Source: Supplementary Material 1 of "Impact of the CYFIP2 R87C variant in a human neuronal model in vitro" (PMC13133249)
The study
The authors use CRISPR/Cas9 to put the epilepsy-associated R87C variant of CYFIP2, an actin-regulating WAVE complex protein, into human H9 embryonic stem cells, and compare neural progenitor cells (NPCs), neurons and cortical organoids with wild type.

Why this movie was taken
It appears to be one of four movies from the cell tracking assay, which covers wild-type and R87C/R87C NPCs with or without the ROCK inhibitor Y-27632 (the assay's control). The file does not say which condition this is. Live NPCs in a glass-bottom 96-well plate are imaged by digital phase contrast (no fluorescent marker; cells are bright on black) with a 20X objective on an Operetta system. The frame looks like four adjoining fields in a 2 by 2 mosaic, with visible seams. Images are 2.5 min apart for 1 h (25 timepoints). No clock or scale bar is printed.

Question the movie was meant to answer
How, how fast and how far do NPCs move over one hour in this condition?

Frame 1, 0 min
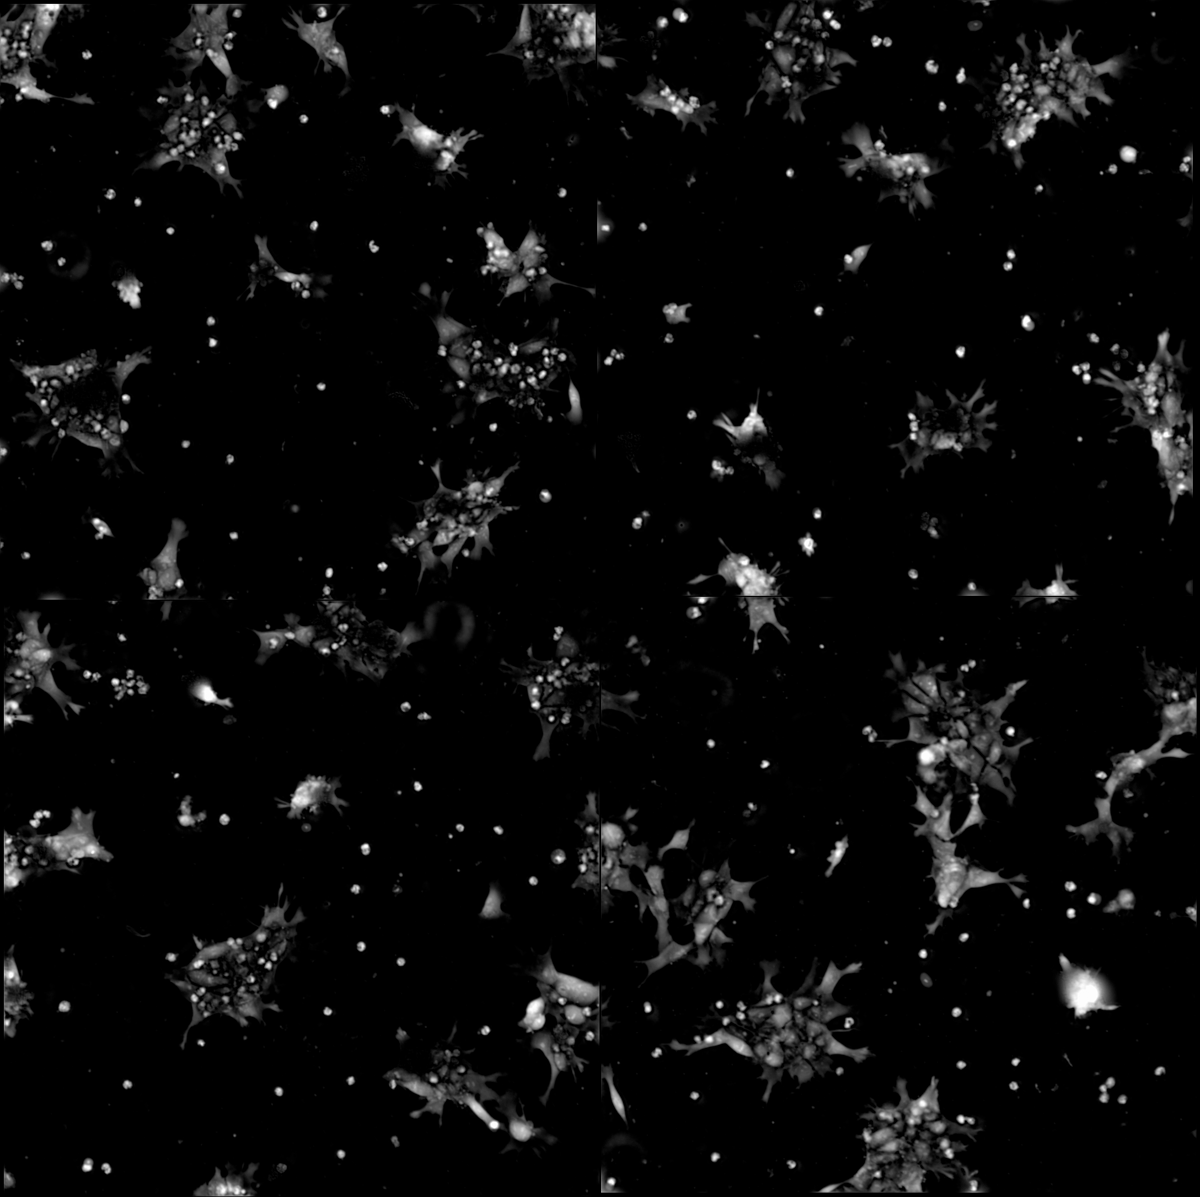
Neural progenitor cells crawl by coupling two actin machines. At the front, active Rac switches on the WAVE complex, and WAVE drives Arp2/3 to build the branched actin that pushes a lamellipodium forward. Toward the rear, ROCK-driven myosin II contracts the cell and helps release its tail. CYFIP2 sits in WAVE and helps hold it inactive until Rac binds; other work suggests that R87C weakens this restraint. The assay asks whether that changes migration, with Y-27632 as a control that lowers contractility. The file does not say which condition this is, and shape alone cannot settle it.

The progenitors are already attached and spread, mostly as separate islands of a few to several dozen cells, so cell-cell adhesion probably competes with dispersal. Cells at island edges are polarised outward, with broad, fan-like or forked protrusions ending in thin spikes, while inner cells are packed together. Some cells link into chains, as below the large island in the close-up, and a few sit alone. Brightness here follows optical thickness, so the glowing mounds are probably piled or poorly spread cells. The many small round bodies, on islands and bare substrate, are probably dead or unattached cells. Wide cell-free gaps leave room to migrate, but one frame cannot show who is moving.

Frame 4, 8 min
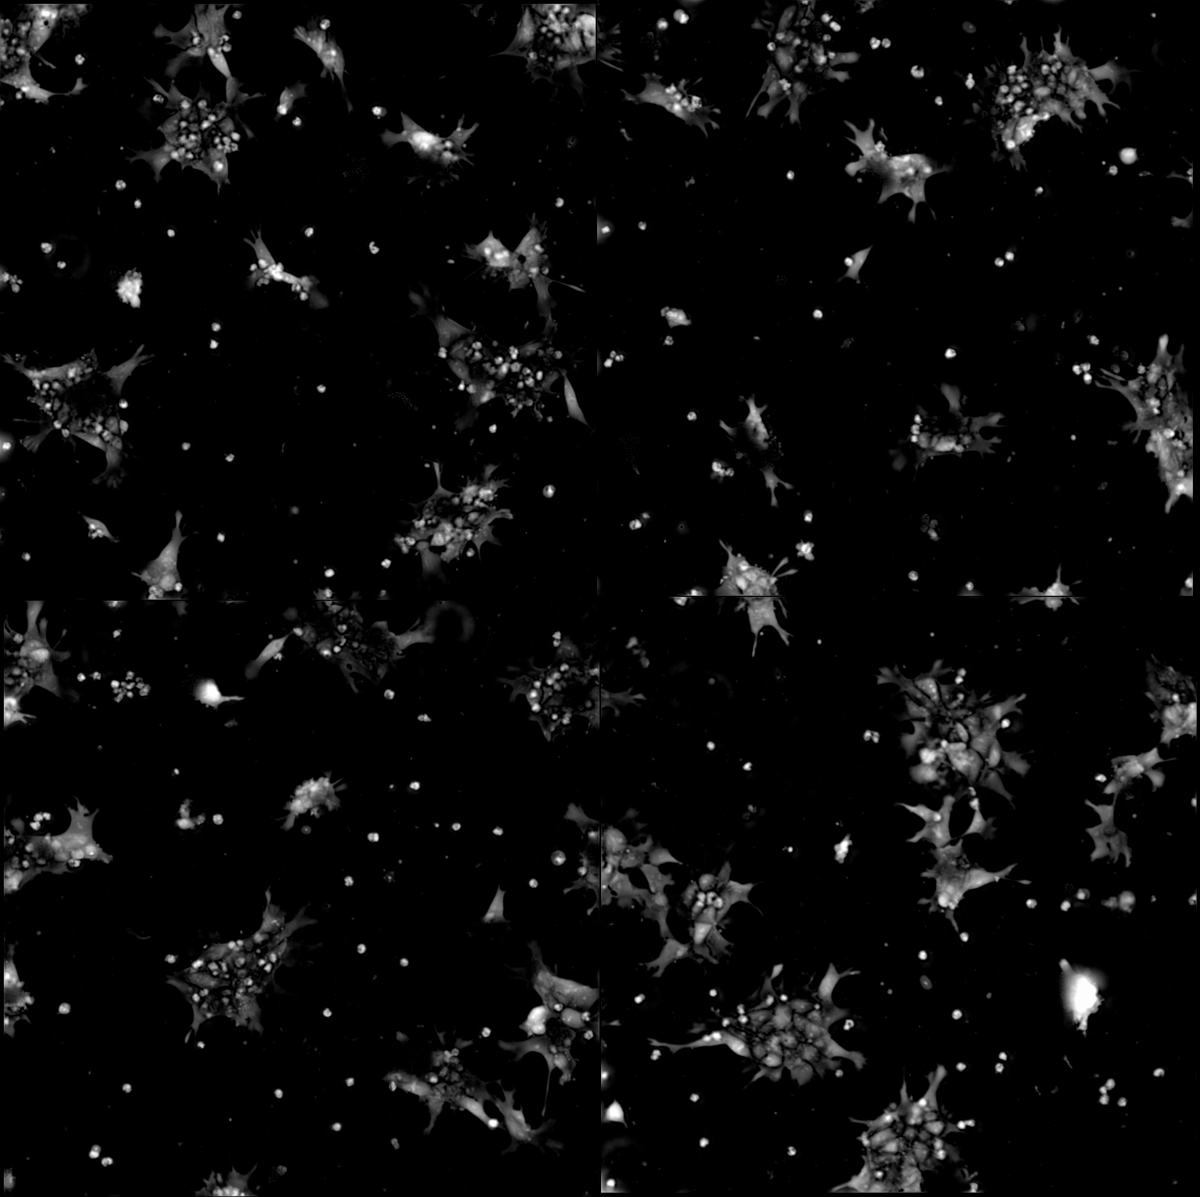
The progenitors are remodelling their edges much faster than they are moving their bodies. Over 8 minutes the islands hold their places while rim cells replace fans and forks with new ones, as expected if WAVE-Arp2/3 assembly and retraction turn over within minutes. Most protrusions seem exploratory: neighbours still hold the cells, so pushing at one edge is probably balanced by adhesion and opposing pulls.

Looser cells change more. The rounded cell at the tip of the lower-left field's chain flattens into a forked shape, and the bright compact cluster near the middle thins and stretches, so some glowing mounds were temporarily contracted, not permanently piled. The opposite also occurs: a spindle-shaped cell beside the central seam is a compact bright body by 5 minutes, through retraction or perhaps mitotic rounding. The chain at the far edge narrows at its junctions as its cells pull into separate shapes. Several small round bodies shift without protrusions, supporting loose attachment rather than crawling. None of this identifies the genotype or drug.

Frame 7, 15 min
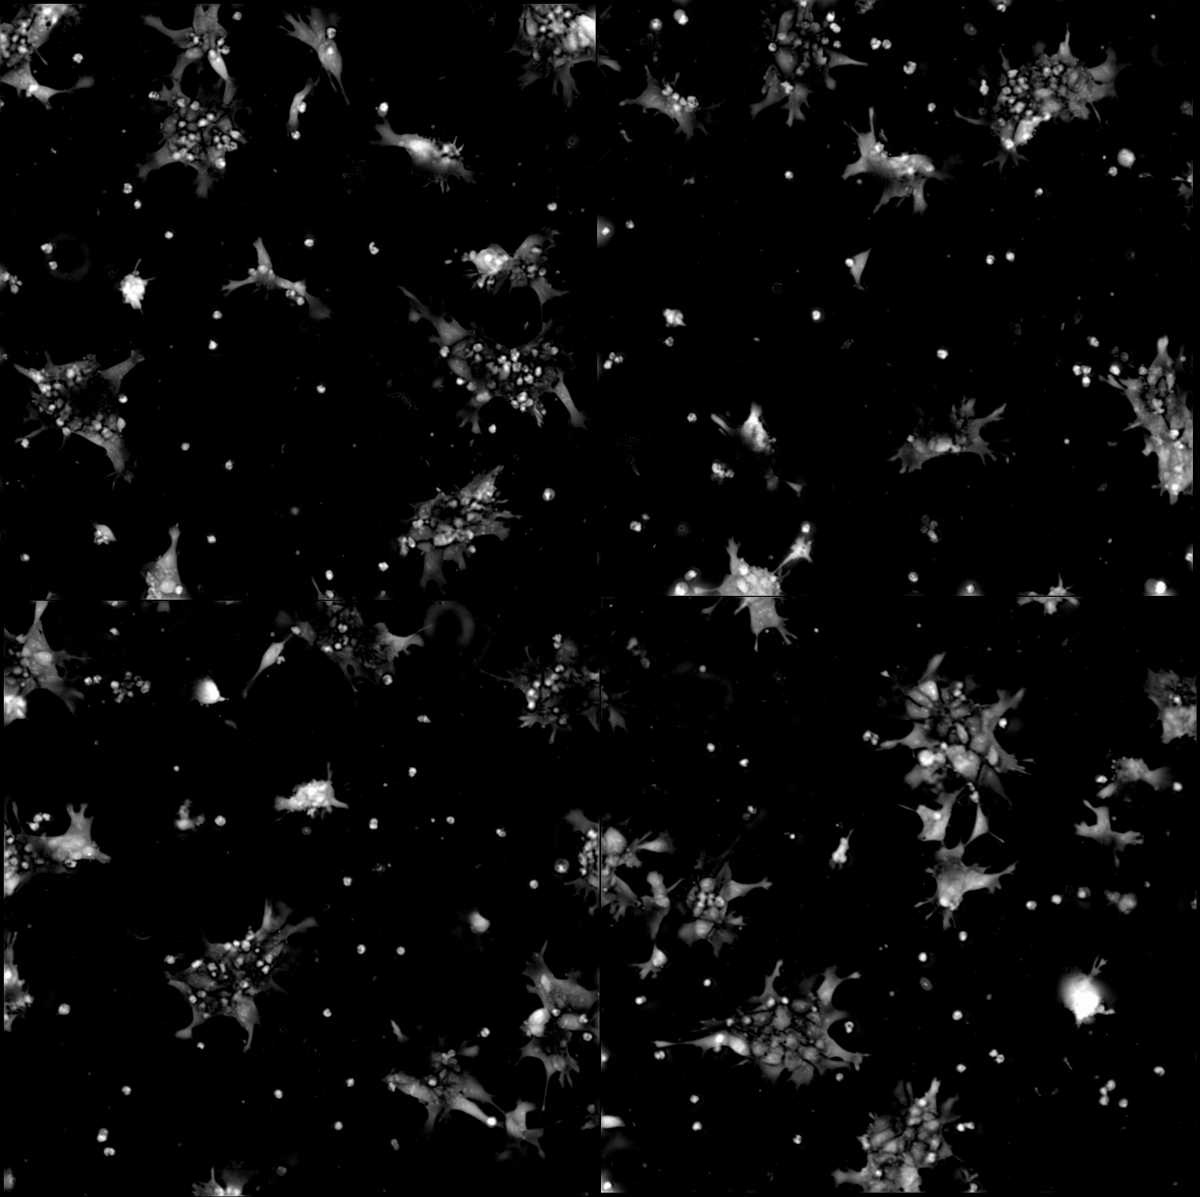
The progenitors are now changing their contacts as well as their edges, with some links breaking while another forms. At the far edge, the upper chain cell lets go of its neighbouring island by 10 minutes, and by 15 the narrowing chain itself comes apart, leaving two forked cells with a gap between them. Each probably pulled against the junction until myosin tension exceeded adhesion. In the upper-right field, near the middle of the mosaic, a small cluster pulls in the branched extension below it and keeps only a stubby fan by 15 minutes, probably retraction by a cell that stays where it is.

Just below, a thin process from the cluster on the horizontal seam reaches a small compact clump, which then stretches along the connection. Exploratory protrusions can therefore capture neighbours, and pulling or spreading probably follows.

Retraction can also move a body. In the lower-left field, a triangular lone cell has spread a fan at its base; between 8 and 10 minutes it drops its opposite tip and its body jumps just over half a body width toward the fan. The fan stays spread, so this fits release of the rear, the last part of a crawling step, better than whole-cell detachment or slower mitotic rounding. Large islands still hold position, so these rearrangements produce little net travel.

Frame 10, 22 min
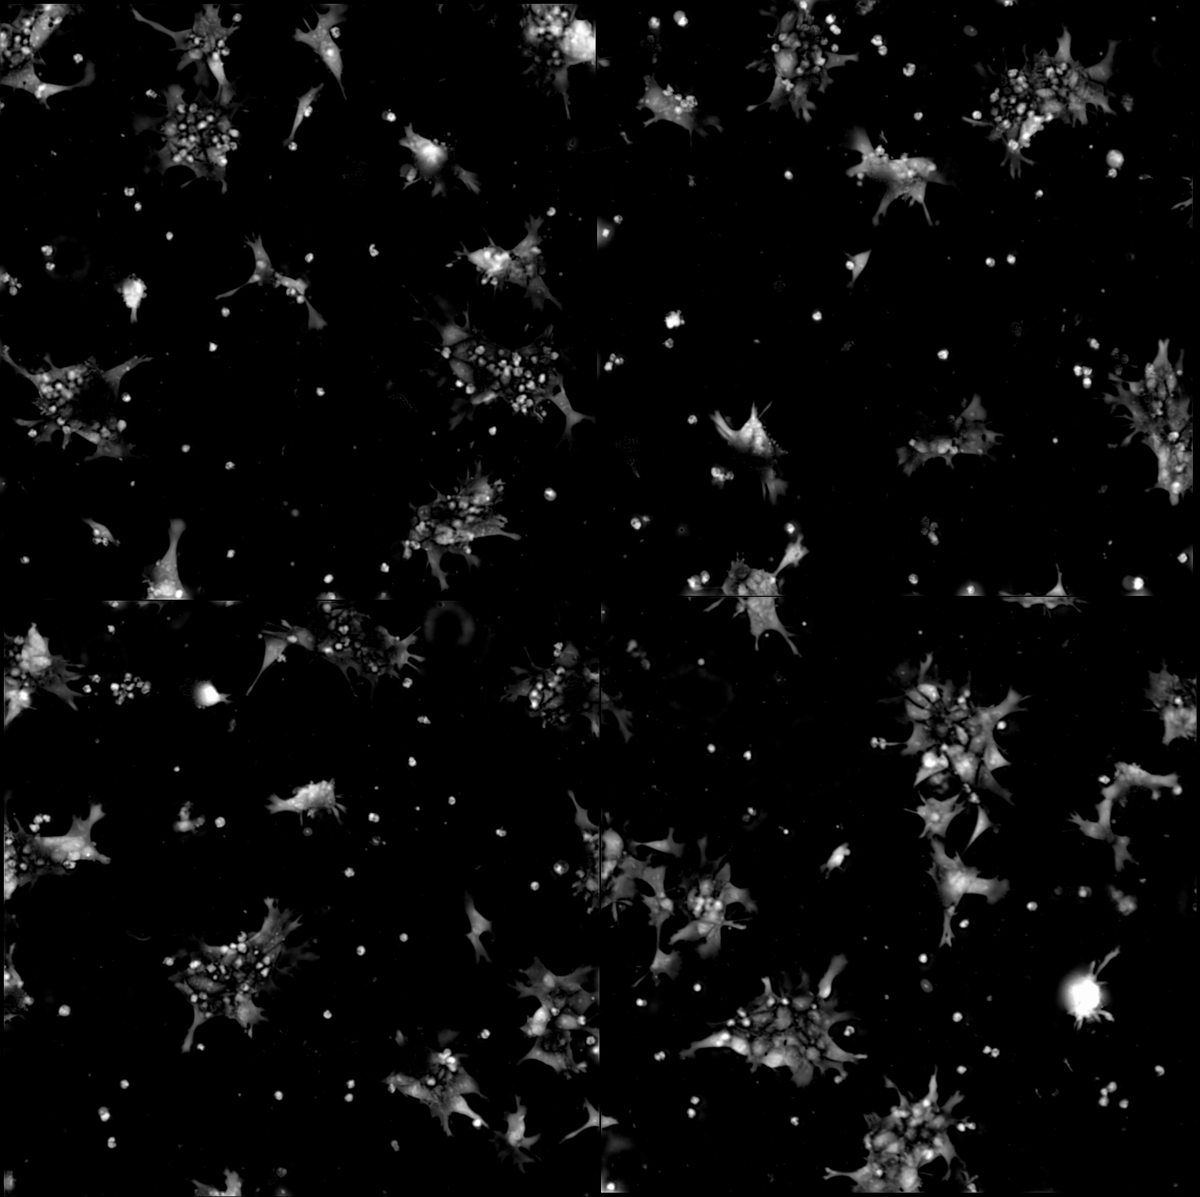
The progenitors are breaking and remaking contacts within minutes, so separation need not mean dispersal. At the far edge, the two cells that had pulled apart extend toward each other and are linked again by 20 minutes. The earlier break was therefore temporary, probably because Arp2/3-driven protrusions kept probing the short gap until they met. At the top of the lower-left field, a spindle cell hanging from its island by a narrow neck widens that junction without ever having left. Elsewhere a link loosens: near the bottom of that field, a cell tethered to an island becomes a separate forked cell.

Two cells that had become compact spread again, each as one cell. The one beside the central seam, near the bottom, sends two long prongs out on the side opposite its old position, and the lone cell in the lower-left field stretches into a pointed spindle. With no sign of daughters in either, retraction explains their compact phase better than mitosis. In the upper-left field, an elongated cluster keeps its long arm until 20 minutes, then is compact by 22. Such abrupt recoil suggests sudden adhesion release under tension. Large islands still barely travel.

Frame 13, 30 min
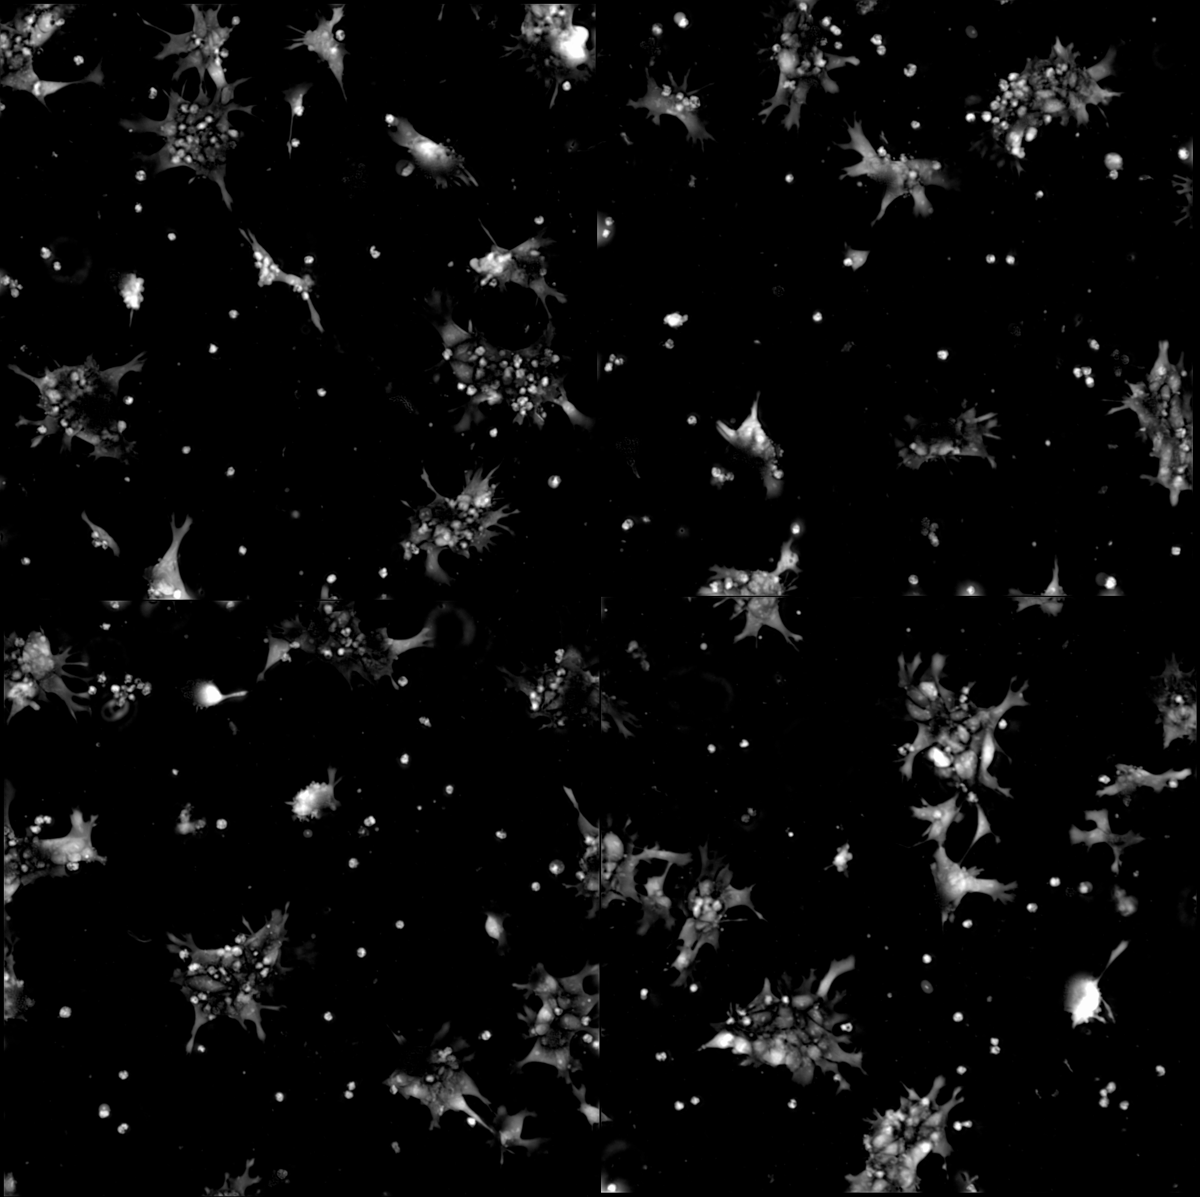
The progenitors are repeating cycles of spreading and retraction, and most cell bodies make little consistent headway. The elongated cluster near the top of the upper-left field, compact at 22 minutes, lengthens by 25 and draws out a thin tail by 28. By 30 that tail is shorter and split into several tips, so the extension did not become a lasting direction of travel. Probably local actin assembly and contractile pulling alternate in dominance.

The lone spindle in the lower-left field becomes compact again by 28 minutes apart from one short tail. It is the same cell that pulled in its rear earlier, and a second shortening so soon fits repeated retraction better than division. Nearby, an elongated cluster also contracts into a bright, thicker mass.

One cell does make progress: the forked cell at the central seam draws in its old end, so by 30 minutes most of its body lies on the side where it had sent its prongs. At the far edge, the re-formed link breaks again by 30 minutes, so that contact was probably weak. Conversely, the forked cell near the bottom of the lower-left field regains a thin bridge to its island. Larger islands replace rim protrusions while staying anchored.

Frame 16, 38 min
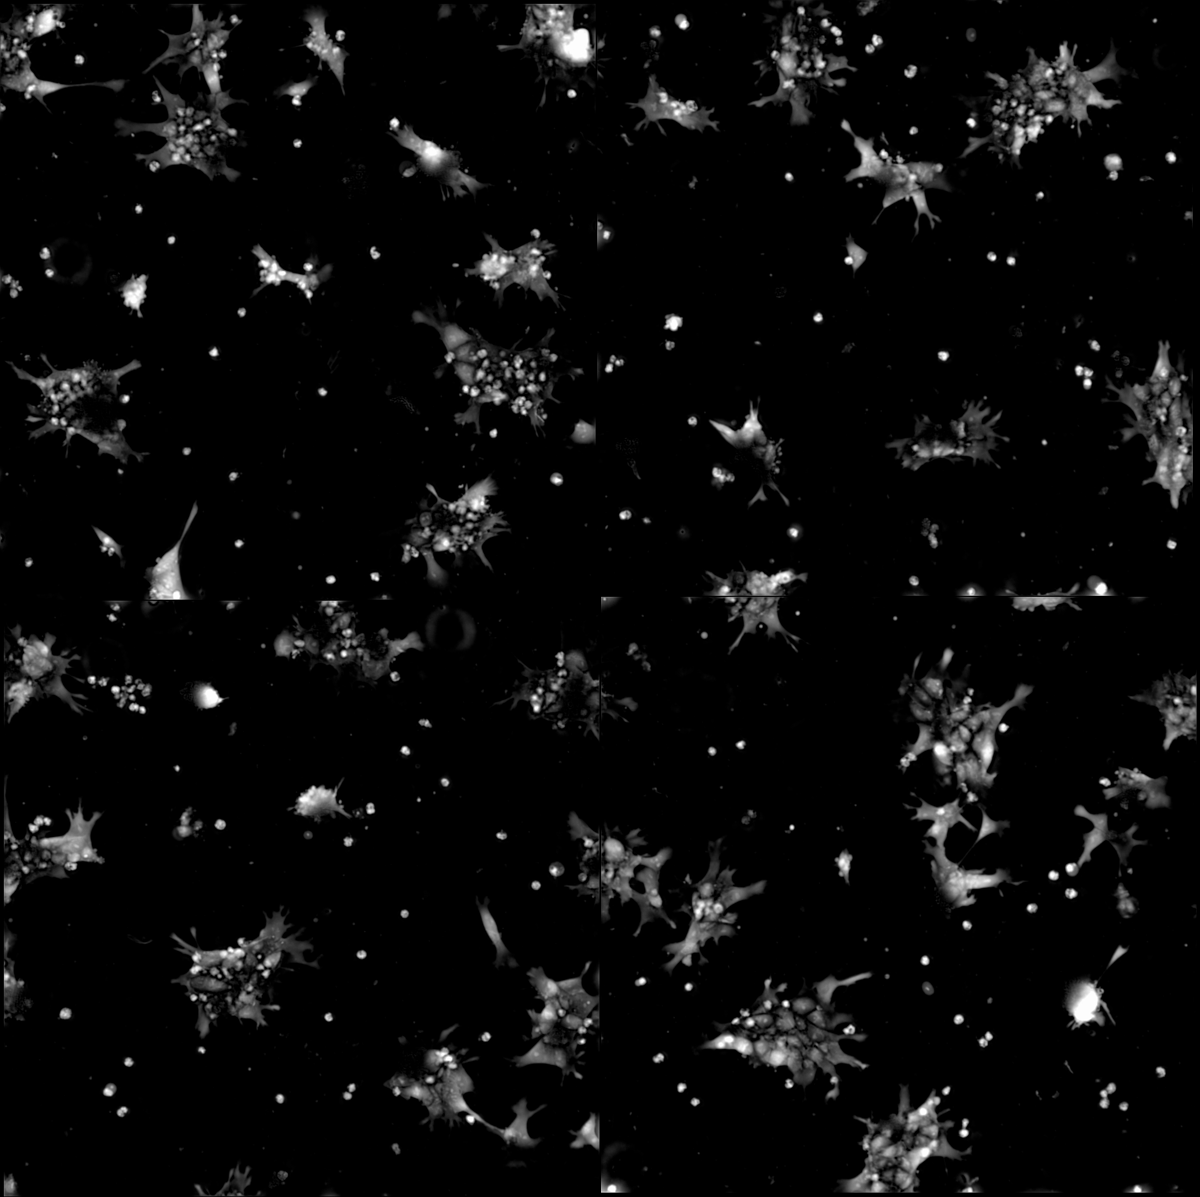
A few progenitors now turn edge activity into short-range movement. At the lower-right rim of the largest upper-left-field island, a cell that was stretching outward hangs on by a thin neck at 32 minutes, parts by about 35, then sits as a compact body roughly one body width farther from the island than at 30 minutes. Outward traction probably exceeded its junctional adhesion, letting the tail release. In the same field, the small tailed cell below the upper cluster shortens its tail as its body shifts toward that cluster, front-rear coordination again leading to movement. The cell that is crossing the central seam contracts into a compact body on its new side by 35 minutes and begins to spread again by 38.

Most changes remain local. The lone spindle in the lower-left field re-extends from 32 minutes as one cell, further supporting repeated retraction over division. Long arms of the forked cluster in the upper-left field withdraw between 32 and 38 minutes, probably by contraction. The forked cell near the bottom of the lower-left field now has a clear bridge to its island, confirming that reconnection. Below the close-up's large island, a thin tether still joins two chain cells. Large islands remain anchored.

